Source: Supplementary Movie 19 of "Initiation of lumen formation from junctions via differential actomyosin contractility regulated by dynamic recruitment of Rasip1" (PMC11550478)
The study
The authors film endothelial cells in living, anaesthetised zebrafish embryos while sprouts join to form the dorsal longitudinal anastomotic vessel. They ask how cell-cell junctions and the apical (lumen-facing) membrane become separate compartments, and what Rasip1, a regulator of Rho GTPases, and actomyosin contractility do in this.

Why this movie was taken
To follow Rasip1 and non-muscle myosin II together in the same cells, without drug or light activation. The embryo appears to be wild type, probably about 32 h post-fertilisation. Green: Myl9a-GFP, a myosin light chain reporter. Magenta: Rasip1-Scarlet-I. Three panels of the same field: merge (left), green alone (middle), magenta alone (right). The clock runs from 0 to 1014 s; about 40 distinct frames, so roughly 26 s apart if evenly spaced. No scale bar is visible. The main text ties this movie to junctions, but the supplementary list may pair Movies 18 and 19 differently, so which compartment is shown is not certain.

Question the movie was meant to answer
How do the Rasip1 and Myl9a signals change over time, and how do their positions relate to each other?

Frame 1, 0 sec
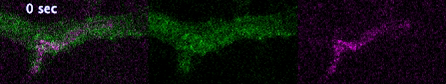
Endothelial cells at the tips of neighbouring sprouts are joining here into the dorsal longitudinal anastomotic vessel (DLAV). A short stalk, probably the intersegmental sprout, meets the dorsal vessel at a T-shaped branch. Where such cells touch, they build a junctional patch, and from other work this contact is then remodelled: junction proteins move to a surrounding ring while the membrane inside becomes apical and can open into a lumen. Rasip1 restrains RhoA signalling and so actomyosin contractility, while non-muscle myosin II, reported by its light chain Myl9a, generates the tension. Imaging both in apparently unperturbed cells tests whether they share a compartment, exclude each other or alternate over time.

At the start, Myl9a is spread through the cell bodies of the stalk and both arms, with only small local enrichments near the branch and along the cell edge, so much of it is probably cytoplasmic rather than in contractile cables. Rasip1 is far more confined: a narrow, continuous tract runs up the stalk, bends at the branch, where it is strongest, and continues along one arm, while the other shows little. That fits a contact or early apical surface between cells, but without a junction marker I cannot tell which. Myl9a overlaps this tract without clearly concentrating there or avoiding it, and no open lumen is evident.

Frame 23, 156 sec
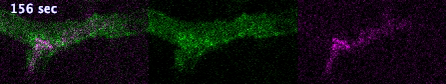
Rasip1 is withdrawing from the start of the arm while the branch holds what it has. The part of the arm's tract nearest the branch loses about a fifth of its signal over these two and a half minutes and grows more diffuse, but the farther tract barely changes, and Rasip1 at the branch and in the stalk stays about level. General bleaching is therefore a poor explanation, and the branch now stands out mainly because its neighbour fades; Rasip1 may be redistributing or the contact there loosening, though a tilt out of focus could do the same. At the branch, Rasip1 resolves at times into two close strands, clearest near 104 s, which could be the two edges of a contact or facing membranes. No dark gap persists long enough to call a lumen.

Myl9a is now somewhat denser around the branch, with its brighter patches often bordering the Rasip1 domain on its dorsal and outer sides from about 78 s, while still overlapping it. Within the branch the two patterns are almost uncorrelated until 130 s. This hints at neighbouring pools, as expected if Rasip1 locally restrains contractility, but the noise leaves that unproven. The cell body also fills the angle between stalk and arm more broadly, already visible by 52 s, probably by spreading or shifting in shape.

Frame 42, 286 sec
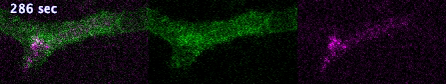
The stalk is broadening under the branch while Rasip1 at the branch is rearranged without net gain or loss. Below the branch the stalk roughly doubles in width by 286 s, turning from a narrow column into a wedge, probably as a cell spreads or shifts into the corner between stalk and arm. Rasip1's two bent strands persist until about 234 s, then give way to separate clusters at 260 s and a more compact, patchy group with a small outlying spot at 286 s. The stalk's Rasip1 tract becomes more broken within the wider stalk but is not weaker. This probably reflects remodelling of a contact or early apical patch, though tilting of a thin membrane sheet could look similar. The gaps between strands change shape from frame to frame, so they do not show a lumen. Along the arm, Rasip1 stays faint and diffuse.

Myl9a remains widespread but is densest around the branch, and its brighter patches from 208 to 260 s overlap the Rasip1 domain, where Myl9a reaches about 1.5 times its level in the arm. This weakens my earlier suggestion of neighbouring pools: at this resolution Rasip1 enrichment does not visibly exclude myosin here, although cytoplasmic Myl9a above or below the membrane could mask a local difference.

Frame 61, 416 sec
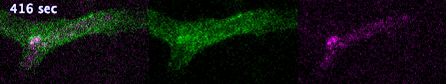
Rasip1 at the branch briefly organises into a ring, which then fades on one side. The clusters link into an arc at 312 s, curve around dim gaps at 338 s and form a nearly complete loop with a dark centre at 364 s. The loop is open on its stalk side by 390 s, and by 416 s a compact cluster at its former dorsal edge dominates, with the arm-side lobe left as a weak spot. That lobe dims where it stands and does not travel toward the cluster, so this looks more like loss or redistribution of Rasip1 than a simple purse-string closure. In wild-type DLAV contacts, immature junctional rings are known to form and collapse, with rising Myl9a, before stable luminal pockets appear [PMC11564304]; this loop could be one, but Rasip1-lined membrane around a short-lived apical pocket or a tilting membrane would also fit. Myl9a is hardly lower inside the loop than on its rim, so no open lumen shows.

Myl9a at the branch sharpens from 312 s, overlaps the brightest part of the Rasip1 structure, and is stronger still at 416 s when the loop has gone. In the widened stalk the relation differs: the Rasip1 tract runs through a core about a fifth poorer in Myl9a than its surroundings, clearest at 338–364 s, which could be local separation or thin cytoplasm around an early apical cleft. Along the arm Rasip1 persists as a faint central tract, while Myl9a there has risen to about a third above its starting level by 390 s and the other arm has not brightened, so this is more than a change in illumination.

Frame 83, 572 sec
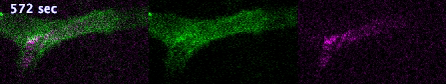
Myl9a and Rasip1 gather most strongly together at the branch around 468 s, just after the loop has gone. Myl9a within the Rasip1 cluster climbs to nearly twice its level in the arm, then eases to about 1.6 times by 572 s. This fits a burst of myosin recruitment to the remaining contact; pulses of Myl9a accompany local junctional constrictions in other wild-type DLAV contacts [PMC11564304], but no junction marker here shows that this site constricts. Rasip1 in the cluster varies between a compact spot and a short bar without reforming the ring. At 442–468 s the stalk tract bends into a hook below it, and the tract stays patchy but continuous with the cluster through 572 s. The arm keeps its faint tract. No lumen is evident.

In the stalk, Myl9a remains weaker centrally, where Rasip1 runs, and stronger along the flanks; this could be local separation, thin cytoplasm or a narrow apical cleft. Two brief Myl9a foci without matching Rasip1 form on dorsal cell edges: one on the Rasip1-bearing arm, brightest at 442 s, and a more intense one on the other arm from 520 to 572 s, cut off by the field. Either could be a local cortical contraction.

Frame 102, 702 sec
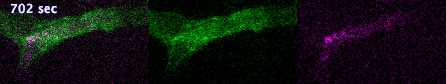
Rasip1 is keeping its focus at the branch while its links to either side change unequally. The cluster shifts between a bar and two or three adjoining spots without reopening into a ring. The stalk tract thins, falling to roughly two thirds of its brightness around 494 s, whereas a diffuse central tract persists along the arm in every frame at a steady level. Because Myl9a in the stalk does not dim over the same time, Rasip1 is probably leaving this stretch of membrane, though part of it could be tilting out of focus. The contact or apical patch probably still runs through the bend. No lumen is evident.

Myl9a still overlaps the Rasip1 cluster, most clearly at 676 s, but it has eased from its peak near 468 s to about 1.4–1.5 times the arm's level. Myosin enrichment therefore weakens while the Rasip1 cluster stays, so the amount of Rasip1 alone does not set it. The Myl9a focus on the other arm is gone by 598 s, consistent with a transient contraction. From about 650 s, Myl9a dims dorsal to the branch, setting off a brighter arm from the dimmer neighbour, perhaps where two cells overlap and shift.

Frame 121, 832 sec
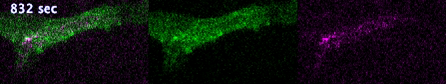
Myl9a is concentrating again at the Rasip1 site on the branch, a second rise after the one near 468 s. Rasip1 shifts from separate spots at 728 s to a short bar along the bend at 780–806 s, then to a bright spot with weak extensions toward the stalk at 832 s. From 754 s a small Myl9a streak appears along the same line, reaching nearly twice the arm's level at 780–806 s, when the two patterns also match best, and easing to about 1.5 times at 832 s. Myl9a's centre lies slightly dorsal to Rasip1, but it has done so throughout, and the gap is narrowest while the streak is sharpest, so the offset is weak evidence for separate subdomains. Myosin is probably being recruited to a junction or apical edge here, without displacing Rasip1.

The stalk's Rasip1 tract remains traceable but keeps weakening slowly, although the stalk's width and Myl9a level hold steady; Rasip1 does not outline an open lumen there. The arm keeps its diffuse central Rasip1 tract. On this arm's dorsal edge a Myl9a focus without matching Rasip1 shows at 728 and 780 s, near where one formed at 442 s, possibly a repeated local cortical contraction.

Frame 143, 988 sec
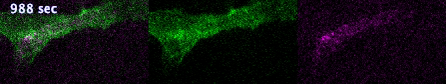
Rasip1 is spreading out from its compact focus at the branch, and the site it shares with Myl9a is losing definition. Rasip1 forms a short bar or row of spots along the bend from 884 to 936 s, then a broader, grainier patch at 962–988 s that merges into the arm's diffuse tract, leaving only a small bright spot. The total at the branch hardly changes while the bright part shrinks, so this is probably redistribution within one continuous contact or apical patch, although a membrane tilting face-on would look similar. The stalk tract is now faint, at about half its brightness in the first eight minutes, while Myl9a in the stalk is undiminished. No lumen is evident.

The Myl9a streak overlaps the Rasip1 bar most clearly at 884 s, where it again reaches about twice the arm's level, then becomes patchier and settles near 1.6–1.7 times as Rasip1 spreads. The two therefore sharpen and loosen roughly together here, rather than alternating. Myl9a also forms a denser band along the arm's ventral side from 858 s, away from the strongest Rasip1, possibly basal cortical myosin or thicker cytoplasm. On the arm's dorsal edge a Myl9a focus without matching Rasip1 is present from 936 through 988 s, close to the site of the earlier ones, and may be renewed cortical contraction. The stalk keeps its wedge shape, with Myl9a along its flanks.

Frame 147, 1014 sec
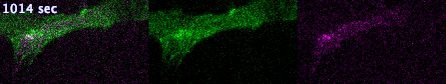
The branch contact remains a shared Rasip1–Myl9a site as the movie ends, and little changes in this last interval. Rasip1 keeps a small bright focus within a grainy patch that extends toward the stalk, with a very faint tract down the stalk and another along the arm. Myl9a overlaps the focus and is about 1.8 times its level in the arm, with its brightest patches just dorsal to the focus and toward the arm. A similar offset has been present since the start, so it does not mark a new separation. The dorsal-edge Myl9a focus on the arm, present since 936 s, persists without matching Rasip1.

Over the whole movie, Rasip1 is repeatedly rearranged between strands, a brief loop and clusters, its bright domain shrinks, and its stalk tract fades. Myl9a gathers at the branch in repeated rises, near 468, 780–806 and 884 s, over a domain where Rasip1 stays. At the branch the two share one site, whereas in the stalk Rasip1 often runs through a Myl9a-poorer core. Neither lasting exclusion nor regular alternation is evident at the branch, and no stable lumen opens. Without a junction marker, the compartment remains unresolved.

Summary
Endothelial cells joining into the DLAV must reorganise their contact so that junctions surround a future apical, lumen-facing membrane. From other work, Rasip1 restrains RhoA-driven contractility during this process, while myosin II, reported here by Myl9a, supplies tension. At 0 s, Rasip1 runs as a narrow tract up the stalk, around the branch and along one arm, probably marking one continuous contact or early apical patch. Myl9a fills the cells more broadly. Rasip1 retreats from the start of the arm by 156 s, forms two strands until about 234 s, then clusters by 286 s. The stalk base doubles in width by about 300 s and then holds its wedge shape. A nearly complete Rasip1 loop at 364 s fades on its arm and stalk sides, leaving mainly a dorsal cluster by 416 s. Later, Rasip1 alternates between spots and bars, then loosens into a grainier patch from 962 s. The arm's tract persists, while the stalk's fades after about 494 s to roughly half. Myl9a gathers at the branch from about 208 s and rises repeatedly, near 468, 780–806 and 884 s. No stable lumen opens.

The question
The movie answers this partly. Rasip1 changes from a tract to strands, a brief loop and shifting clusters (0, 104, 364, 416 s), and its bright domain shrinks. Myl9a stays widespread but becomes locally enriched in the Rasip1 domain, from about 1.3 times the arm's level at the start to nearly twice at 468, 780–806 and 884 s, falling to about 1.4 times between. The patterns are almost uncorrelated at the branch until 130 s and overlap clearly from 208 s. In the stalk, by contrast, Rasip1 often lies in a core about a fifth poorer in Myl9a from 312 s, so their relation may depend on place. Myl9a lies slightly dorsal to Rasip1 throughout, least when enrichment is strongest, so this is weak evidence for subdomains. Rasip1 persists through Myl9a's rises and falls, so neither lasting exclusion nor alternation appears at the branch. Cytoplasmic Myl9a may mask finer separation, and without a junction or apical marker the shared compartment, and any effect of Rasip1 on myosin, remain unresolved.

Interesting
1. Rasip1 forms and loses a loop within about 80 s (338–416 s), and Myl9a at the site peaks soon after, at 468 s. Immature junctional rings that collapse with rising Myl9a are known in wild-type DLAV contacts [PMC11564304], but here the arm-side lobe dims in place and is not drawn in. I am fairly sure of the shape change, but not its cause. Fast volumetric imaging with VE-cadherin and Podocalyxin markers would distinguish a junctional ring, an apical pocket and a tilting membrane.

2. Myl9a foci appear at dorsal cell edges without matching Rasip1: on the other arm at 520–572 s, and repeatedly near one place on the Rasip1-bearing arm, at 416–468, 728–780 and 936–1014 s. They may be local cortical contractions. I am fairly confident that they recur, less so of the mechanism. A RhoA activity sensor with edge tracking would test this.

3. Rasip1 in the stalk falls to about half after 494 s while Myl9a there does not dim and the arm's Rasip1 tract is steady. Rasip1 may be leaving this stretch of apical membrane or contact, though a tilt of the membrane could contribute. I am fairly confident of the decline. Photoconvertible Rasip1 with an apical marker would show whether it moves to the branch or is lost.

